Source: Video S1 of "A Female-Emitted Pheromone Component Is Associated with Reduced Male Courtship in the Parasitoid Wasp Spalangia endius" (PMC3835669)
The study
The authors place a virgin male with either a virgin or a previously mated female, film the pair from above, and sample the chamber air in real time by mass spectrometry for a volatile pheromone component, methyl 6-methylsalicylate. Females were mated under observation and then separated from that male. Pairs acclimated for 30 min in the chamber on either side of an opaque barrier, which was withdrawn to let them meet.

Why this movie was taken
It is the example interaction for the mated-female treatment. One panel, camcorder view without fluorescent markers; the chemical signal is not shown. The virgin male starts in the bottom compartment and the mated female in the top one. The round chamber is described as 10 mm across with a clear lid; mesh-covered holes in its wall allow air to be drawn through. Which visible side channel is the air intake is not labelled. No clock or scale bar is visible in the two frames supplied; the frame interval is not given.

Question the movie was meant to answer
How do a virgin male and a previously mated female behave towards each other once they can meet?

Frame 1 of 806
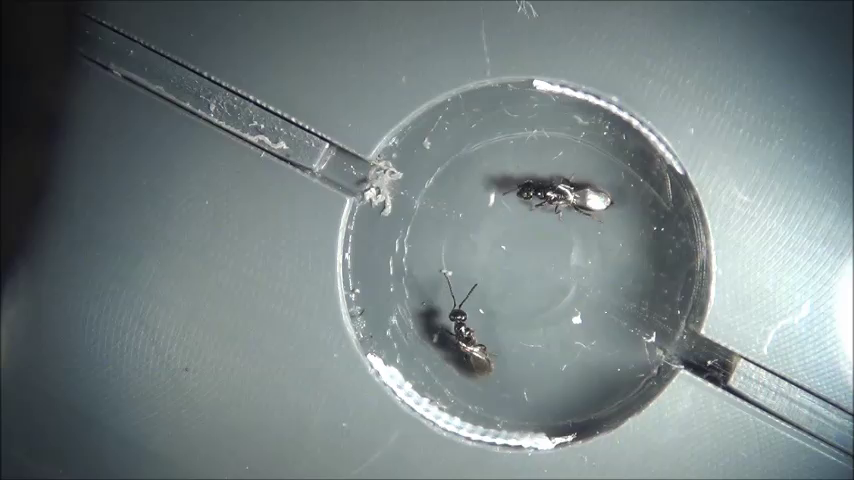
Two small parasitoid wasps, a virgin male and an already mated female, are sharing a chamber but have not made contact. *Spalangia endius* females lay their eggs on fly pupae inside the puparium. As in other Hymenoptera, stored sperm lets a female produce daughters from fertilised eggs, while unfertilised eggs become sons. In *Spalangia*, females usually mate only once, so a mated female probably gains little from further courtship, whereas a virgin male still gains from any female that accepts him. Males of parasitoid wasps like this one typically find a female by odour and touch, mount her and court before copulating. The experiment asks whether the two still court, or whether one of them turns the encounter away, possibly using methyl 6-methylsalicylate, which the film cannot show.

The male, in the lower half, holds his long antennae forward and apart, the posture of a wasp sampling air and substrate. His head points toward the upper half, but not squarely at her. The female, broad-bodied and with her antennae less exposed, lies across his heading about one to two body lengths away. No barrier is evident between them, so they can probably meet now, but one still frame cannot show whether either has detected the other.

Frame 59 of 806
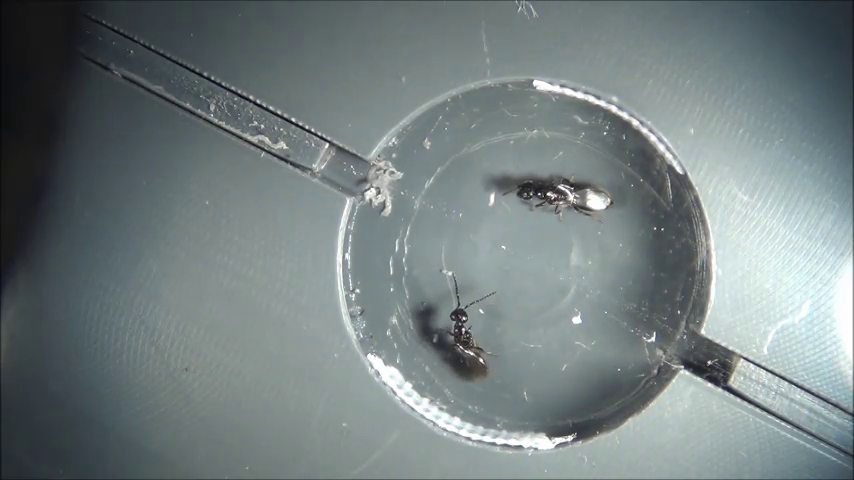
The male is sampling his surroundings with his antennae before committing to walk. While he stays in place, the antenna nearer the female swings outward until it stands almost at right angles to his head, then comes partway back. The other moves inward to point more nearly straight ahead. Each insect antenna carries many odour and touch receptors, so moving the pair probably lets him sample different air and the space beside him. Any odour he receives would be carried by diffusion and by the air drawn through the chamber.

This is not yet evidence that he has located her: the outward swing carries the antenna past her direction, and he neither turns his body squarely toward her nor advances. Spontaneous scanning explains it as well as a response to female odour.

The female holds her position and posture, with no visible approach, retreat or rejection. Courtship has not begun, so her mated state has not yet been tested by contact.

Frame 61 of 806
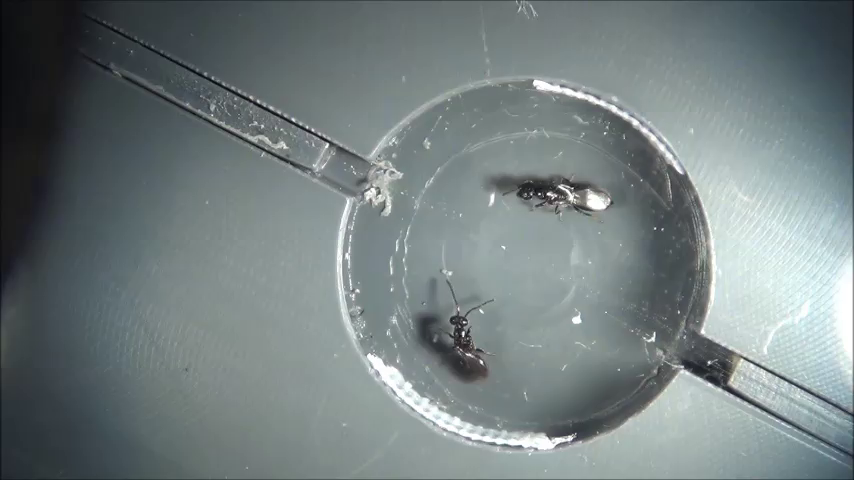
The male is still scanning from a standstill and has not begun an approach. The antenna farther from the female, which had been drawn in to point nearly straight ahead, now swings outward again, away from her. The nearer one stays extended to the side but bends more at its elbow. His head and forebody draw back slightly while his abdomen hardly moves, so he is probably shifting his stance over planted feet. In insects, muscles in the head and in the antenna's basal segment aim the sensory shaft, so he can probably resample the space around him without walking.

The outward swing away from her fits general searching slightly better than orientation to her odour, although a volatile already mixed through so small a chamber might give him little direction. The female keeps her place and heading, showing no clear response to him.

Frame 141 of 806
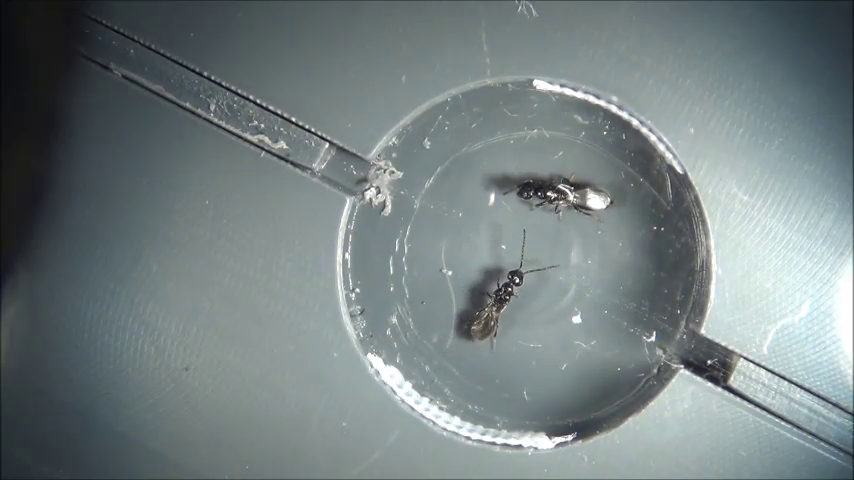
The male has switched from scanning to approach, turning toward the mated female and then walking at her. He first straightens with his antennae held closer together. His head and antennae then swing to her side, his body follows, and he steps forward, ending roughly one body length away. His body axis now points at her midsection, with one antenna extended toward her and the other out to the side.

This strengthens the case, left open earlier, that he has located her, though a chance turn is still possible in so small a chamber. The cue is unknown: he could be comparing odour as his antennae sweep, or seeing a dark wasp-sized shape. Her own movement is an unlikely cue, since she shows almost none. His brain probably turns such input into uneven stepping by the legs on the two sides, and so into a turn.

The female neither retreats nor turns to face him. Without contact, her stillness is neither acceptance nor rejection.

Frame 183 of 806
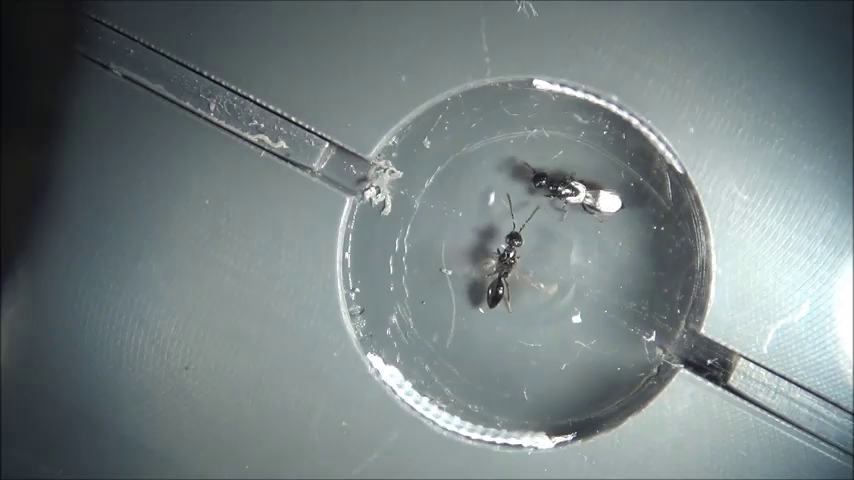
The male has moved from approach to probable courtship: he closes in on the mated female's head, stops, and starts fanning his wings. He first turns toward the space ahead of her, then back, until his antennal tips lie at or very near her head and forelegs, though touch cannot be confirmed. His wings then leave their folded position and blur out to the sides, exposing his dark abdomen while his feet stay almost in place. This makes a chance turn much less likely than detection of her. In parasitoid wasps, males commonly fan when aroused by female odour or contact. Flight muscles in his thorax probably drive the beats, which may pull odour over his antennae or send her air movement and vibration.

The female holds still until fanning is under way, then pivots her head away and shifts slightly backward. This is her first clear response, perhaps to touch or fanning. It could be early avoidance, but such a small shift is not yet rejection.

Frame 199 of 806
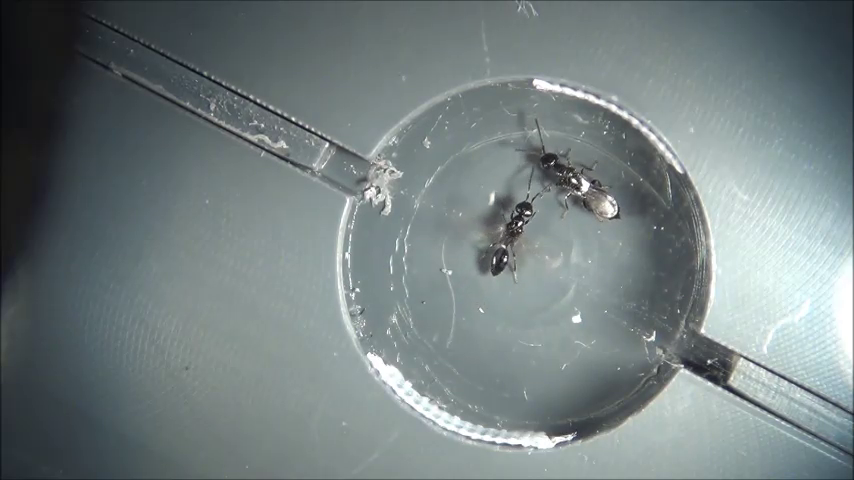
The male keeps courting as the female turns away: he goes on fanning while stepping in, and his nearer antenna comes to overlap her foreleg and the side of her thorax again. Touch is likely, though a view from above cannot prove it. Her first pivot has opened a gap between her and his antennal tips, which had reached her head and side before he began to fan. He keeps fanning across that gap until he closes it, so once courtship has started, odour, sight or the memory of contact may sustain it. Antennal touch would add cues from the waxy hydrocarbons on her cuticle; in the related wasp *Lariophagus distinguendus* these stimulate males to fan (PMC4633539).

The female pivots progressively, swinging her head away from him while her abdomen moves slightly the other way, with her antennae more extended and legs more spread. Her turning goes on while he is out of reach, so fanning or odour could be driving it as well as the earlier antennal approach. It offers him her flank rather than her head, but she does not walk off, so this is mild avoidance or repositioning, not clear rejection.

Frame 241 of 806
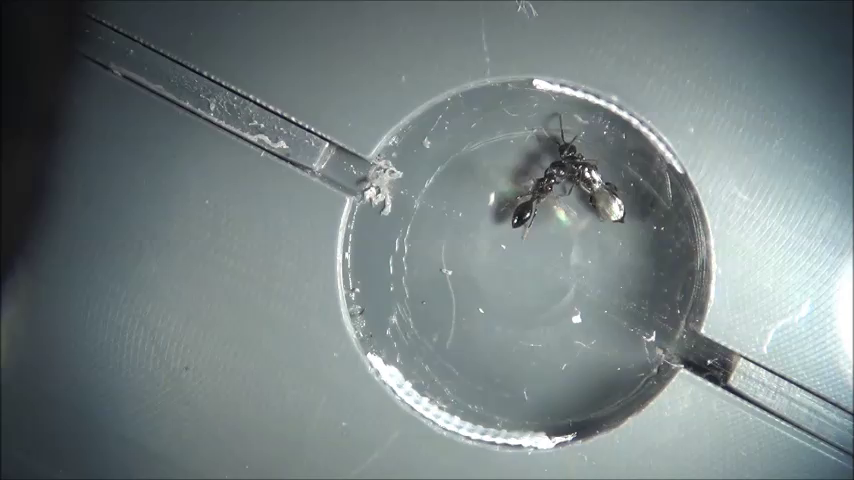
The male has gone from fanning beside the mated female to close physical courtship, and may be about to mount. He keeps his wings spread and blurred as he steps forward, antennae leading, until his head and forebody overlap her neck and front thorax. Contact is now very likely, bringing cuticular chemicals and touch within reach of his antennae and mouthparts. His abdomen is still well off to her side, so he has not mounted. That he courts this far suggests her mated state gives off no cue that stops him at a distance.

The female goes on swinging her head away while her abdomen stays nearly fixed, then stops turning as he closes the last gap. Her extended antenna bends only at the end, perhaps in reaction to touch. Her earlier pivot therefore has not become escape, but holding still is not consent: in many parasitoid wasps, a receptive female lowers her head and opens her genital orifice, neither of which can be confirmed here.

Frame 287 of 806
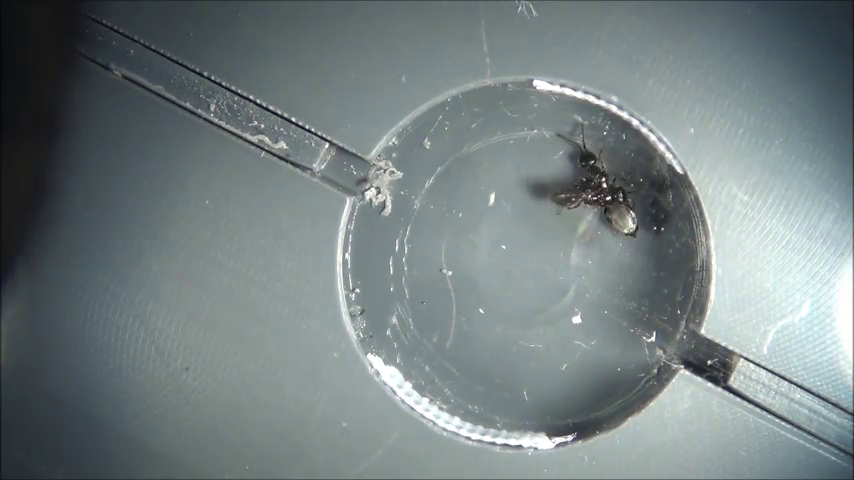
The male now mounts the mated female, but crosswise, so he is not positioned to copulate. Still fanning, he climbs from her neck onto her thorax. His wings then fold back over his abdomen, and his head emerges across her back toward her far side. By the end his head has worked rearward to near the base of her abdomen, and at least one wing is out again. The pause fits a switch from fanning to climbing, perhaps driven by touch and contact chemicals, with fanning possibly resuming afterward. His abdomen still projects from her flank, and no genital contact is visible.

This confirms the mount anticipated earlier and shows that her mated state has not deterred him even at contact. She shifts slightly backward and sideways, away from the side he climbed from, while keeping her heading. That could be avoidance or simply his push and weight. Her antennae swing toward his side, but she neither runs nor visibly kicks, so rejection remains unproven.

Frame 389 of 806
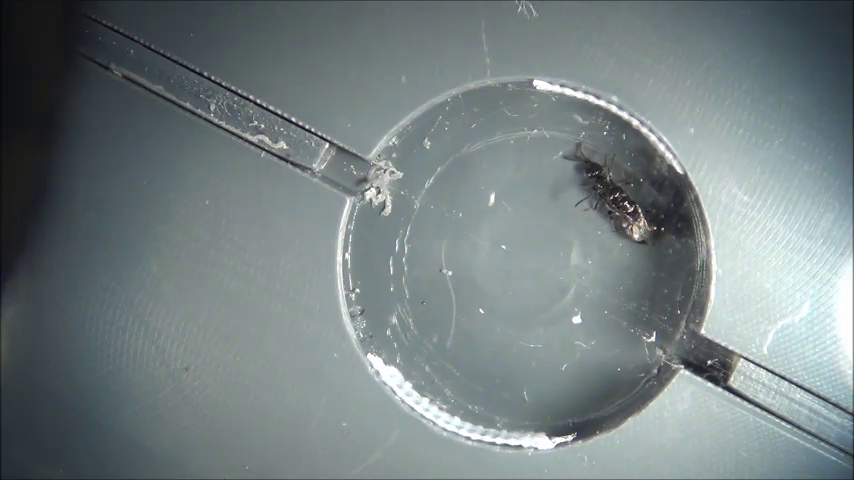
The male turns his crosswise mount into one aligned with the mated female, backs up to her rear, and then creeps forward again to a courting position. He first swings round on her back with his wings folded, bringing his head up beside her. He then centres himself over her midline and slides rearward until his head lies near the base of her thorax and his wings overhang the tip of her abdomen. That is probably an attempt to copulate. In related wasps, copulation follows only when the female lowers her head or antennae and opens her genital orifice (PMC4633539, PMC6163980). He soon moves forward until his head lies just behind her neck, and largely stays there, so the attempt probably met no receptive response. Small body vibrations, a feature of courtship in *Spalangia*, would be hard to resolve here.

He has not clearly copulated. His wings and legs hide the tip of her abdomen while he is farthest back, so a very brief contact cannot be excluded, but the tip is bare again once he moves forward.

The female carries him almost in place, her legs becoming more visibly splayed and her antennae bending late on. Bracing under his weight explains this as well as resistance, and she neither runs nor dislodges him, so she has shown neither acceptance nor clear rejection.

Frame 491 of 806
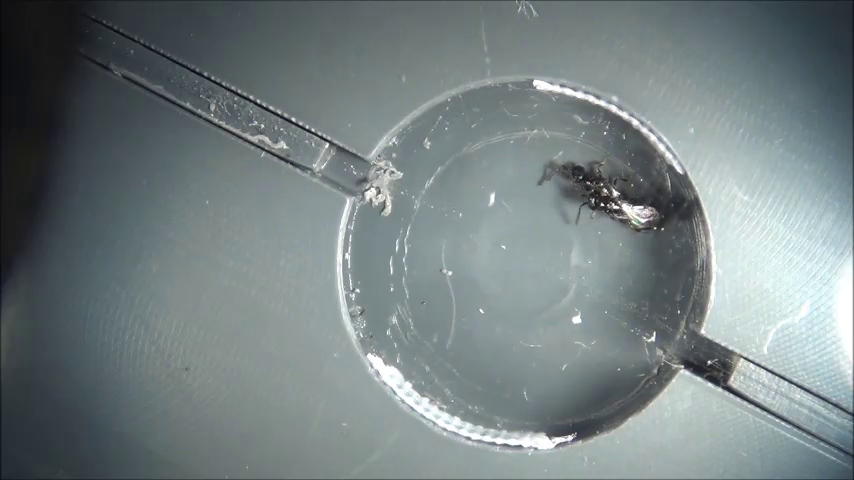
The mated female becomes more active under the mounted male, yet he stays on her, so courtship continues without clear copulation. She pivots early, swinging her head to her left with antennae stretched wide, then largely holds her new heading. The turn could be an attempt to unseat him, but it carries him along and she does not run, so a response to his weight or courtship is equally possible.

The male then shifts off her midline. His wings, which had lain compactly over her abdomen, move toward her right as his forebody slips down onto her left shoulder, and he ends lying along her left side with his head by her neck and his wings still over her rear. From there one of his antennae repeatedly lies across her head while the other flicks outward. This looks like resumed courtship at her head, where related males stroke the female's antennae with their own (PMC4633539), though slipping after her turn could have put him there.

Her antennae end more bent, but no genital contact or decisive rejection is visible. Whether she is releasing a deterrent odour cannot be judged from movement alone.

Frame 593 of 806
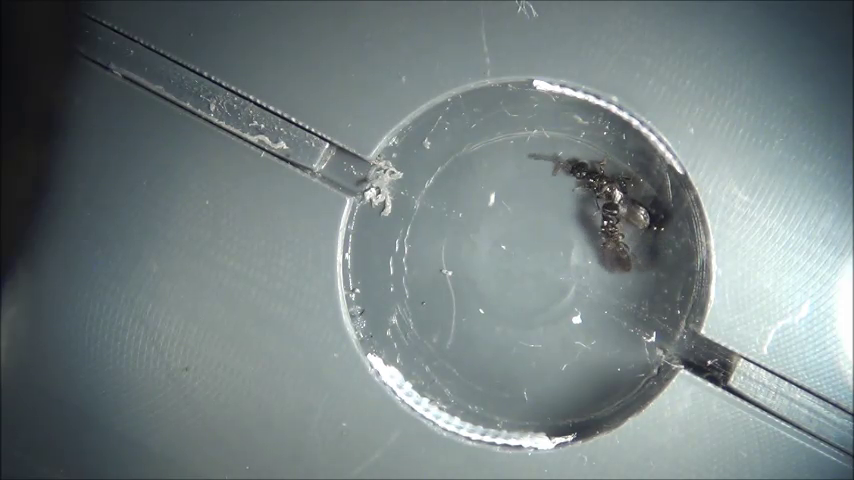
The male gives up the mount after a long stay, without clear copulation. He first works back from the female's left shoulder to her midline, and for much of the interval lies lengthwise on her with his head by her neck and his moving antennae spread on either side of her head, so he is probably still courting. He then slips to her left, backs along her flank and comes off fairly quickly, swinging round until he stands at about 45 degrees to her, head still at her flank and abdomen pointing away. Her own wings and abdomen are now exposed, and their abdomen tips are well apart, so they are not joined.

She keeps her place and heading, with no obvious kick, run or violent turn to throw him. That makes a withheld receptive response, or a chemical deterrent she may have released, plausible reasons for his dismount, though a small leg push or lost grip could be missed. Her antennae end stretched straight forward. He still faces her at close range, so he may have abandoned this mount without having lost interest.

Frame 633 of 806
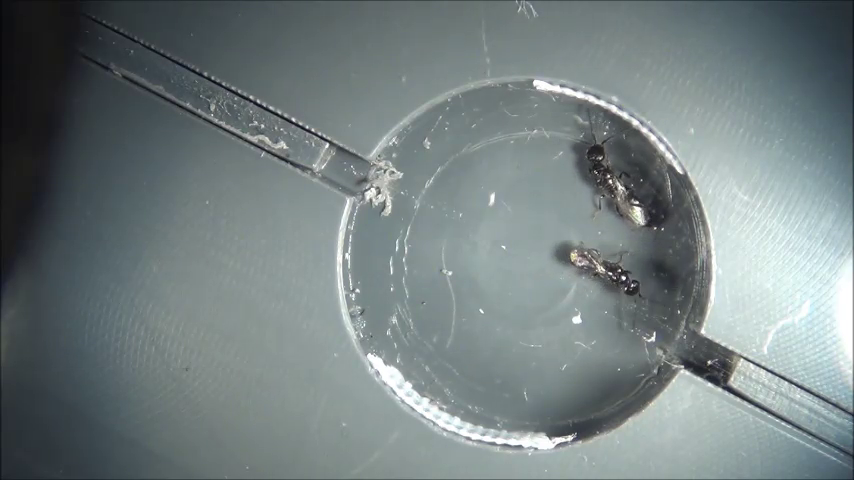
The male now abandons courtship, at least for the moment: he leaves the mated female's side and turns his back on her. He first slides from her flank toward the rear of her abdomen, head still close to her, which could be a last antennal check of her rear or simply the start of withdrawal. Contact then breaks, and he pivots steadily until his head points away from her and his abdomen is toward her side. His wings stay folded, with no fanning, so this weakens the earlier suggestion that he kept his interest after dismounting.

No kick or chase from her is visible, so her failure to become receptive, or a deterrent odour, probably ended his courtship more than force did. Sensory adaptation or fatigue remain possible.

The female pivots her head away from his side over a nearly fixed abdomen, while her antennae, held together, spread apart. She is probably resuming sampling of her surroundings, free of his weight.

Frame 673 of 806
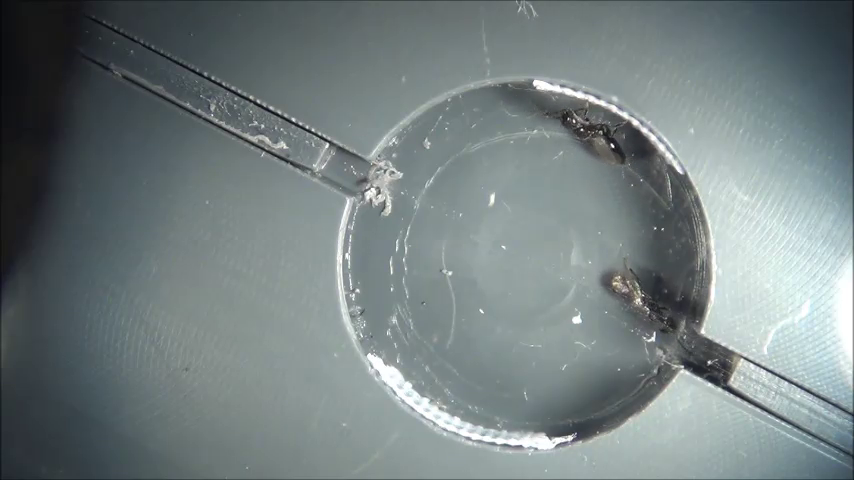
The pair has now fully disengaged. The male walks off first, heading toward the side channel nearest him, and reaches the chamber wall early. He then stays there with his head at the channel mouth and his abdomen still toward the female's side. Moving air or a gap could draw a searching wasp there, or he may simply have met the edge. The direction of airflow is unknown, so this does not show that he is escaping her odour.

The female leaves only after he has settled. She walks forward to the rim, slowly at first, then swings to her left until she lies along the wall, legs spread and body tilted as if climbing. Because he was already gone, this looks more like resumed exploration than flight.

He neither turns, fans nor follows as she moves. That strengthens the case that his courtship drive has dropped, perhaps through a deterrent odour or her lack of receptivity, though greater distance alone may have weakened her cues.

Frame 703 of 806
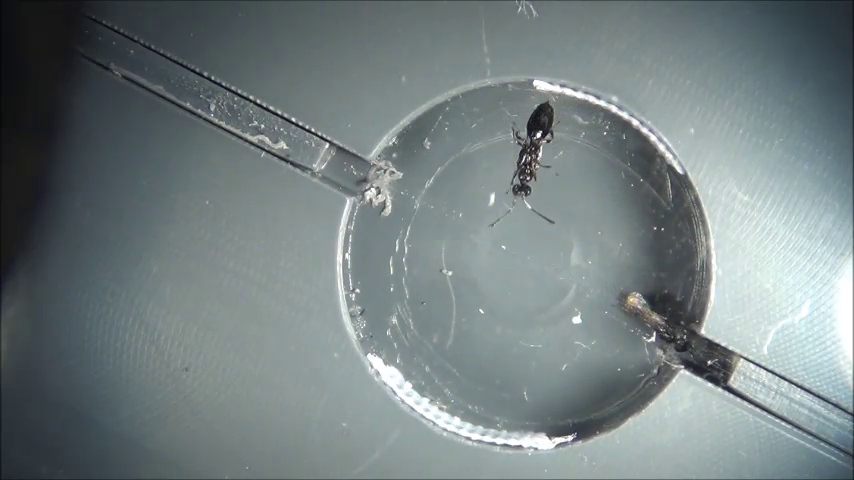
The mated female resumes exploring, while the male shows no renewed courtship. She creeps along the wall with her legs braced against it, swings her head away from the rim, then pauses with one antenna reaching into the open space. She next turns further and walks inward, ending with her antennae spread in a V. Her dark abdomen now shows without wings over it, so she has probably climbed from the wall onto the underside of the lid and is seen from below. Touch at the antennae and grip at the feet probably guide such a crossing.

Her path leads toward the middle of the chamber, not squarely at the male, so she is neither clearly seeking nor avoiding him.

The male edges deeper into the channel mouth, head first and wings folded. His continued indifference fits a lasting drop in courtship drive, but attraction to airflow or an apparent exit could also hold him there. Neither movement shows whether a deterrent odour was released.

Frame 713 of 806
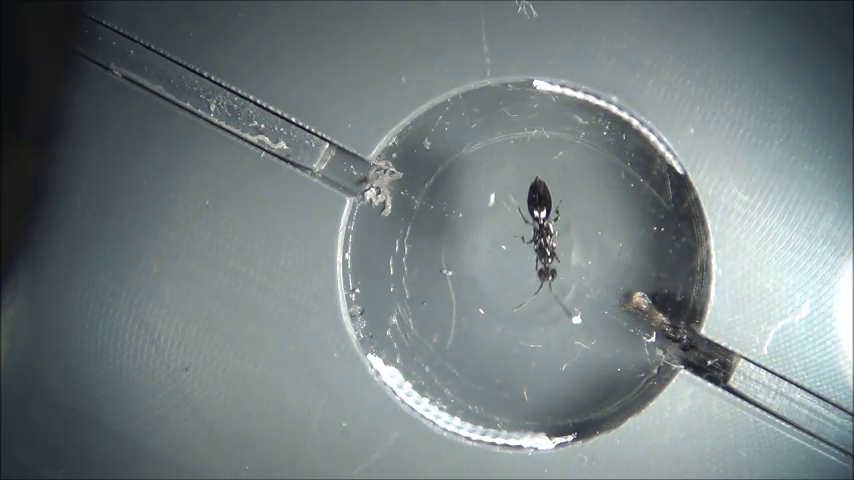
The mated female keeps exploring the open chamber, walking inward while her antennae work independently. Early on one antenna shortens in view as the other stays stretched toward the male's side. Her head and body swing that way as she advances, she slows, the antenna on his side blurs in a quick sweep, and then she steps forward again and straightens. This stop-and-sample walking probably lets her touch the surface and test the air before each advance. Her wingless-looking underside stays in view, and a soft shadow falls well away from her body, strengthening the case that she is upside down on the lid, held by her feet.

The swing toward the male brings her nearer to him but is not sustained, so it fits searching better than attraction or avoidance. He stays in the channel mouth with no visible turn or fanning as she approaches, which weakens distance alone as the reason for his lost interest, although she may be on a different surface and out of his view.

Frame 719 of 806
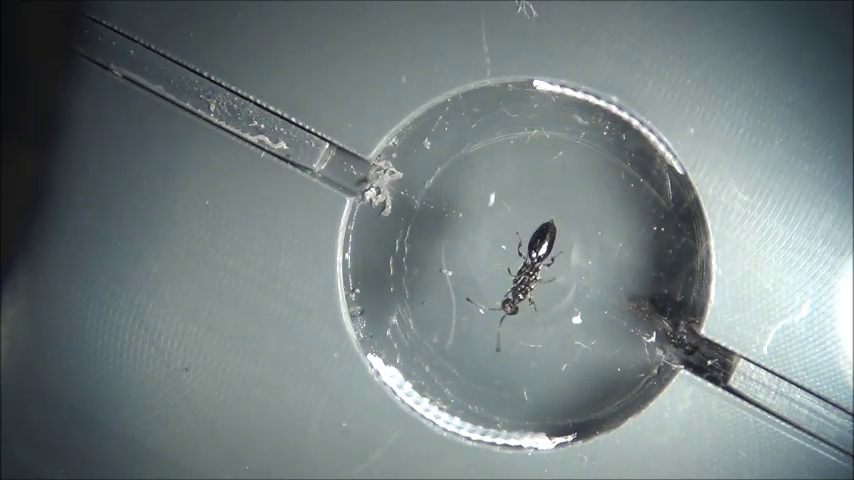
The mated female steers away from the male's side as she keeps exploring. She first walks forward with little change in heading while her antennae swing away from his side. Her head and thorax then follow, and her abdomen comes round last, until her body slants away from the channel where he sits. Antennae leading body is what touch- or odour-guided steering would look like. Her brain probably turns such input into longer steps by the legs on the outer side of the turn.

This reverses her earlier brief swing toward him, which further weakens attraction. Avoiding him or his odour is possible, but alternating turns are also ordinary searching, and she shows no burst of speed that would suggest flight.

The male begins to shift at the channel mouth. His head stays foremost, but midway the glint on his folded wings goes out and his hindbody becomes dark and narrow, as if he were tipping onto his side while climbing into the opening. Her passing shadow dims the wall beside him only slightly, so it does not account for this. He is moving without fanning or turning toward her, which is not renewed courtship.

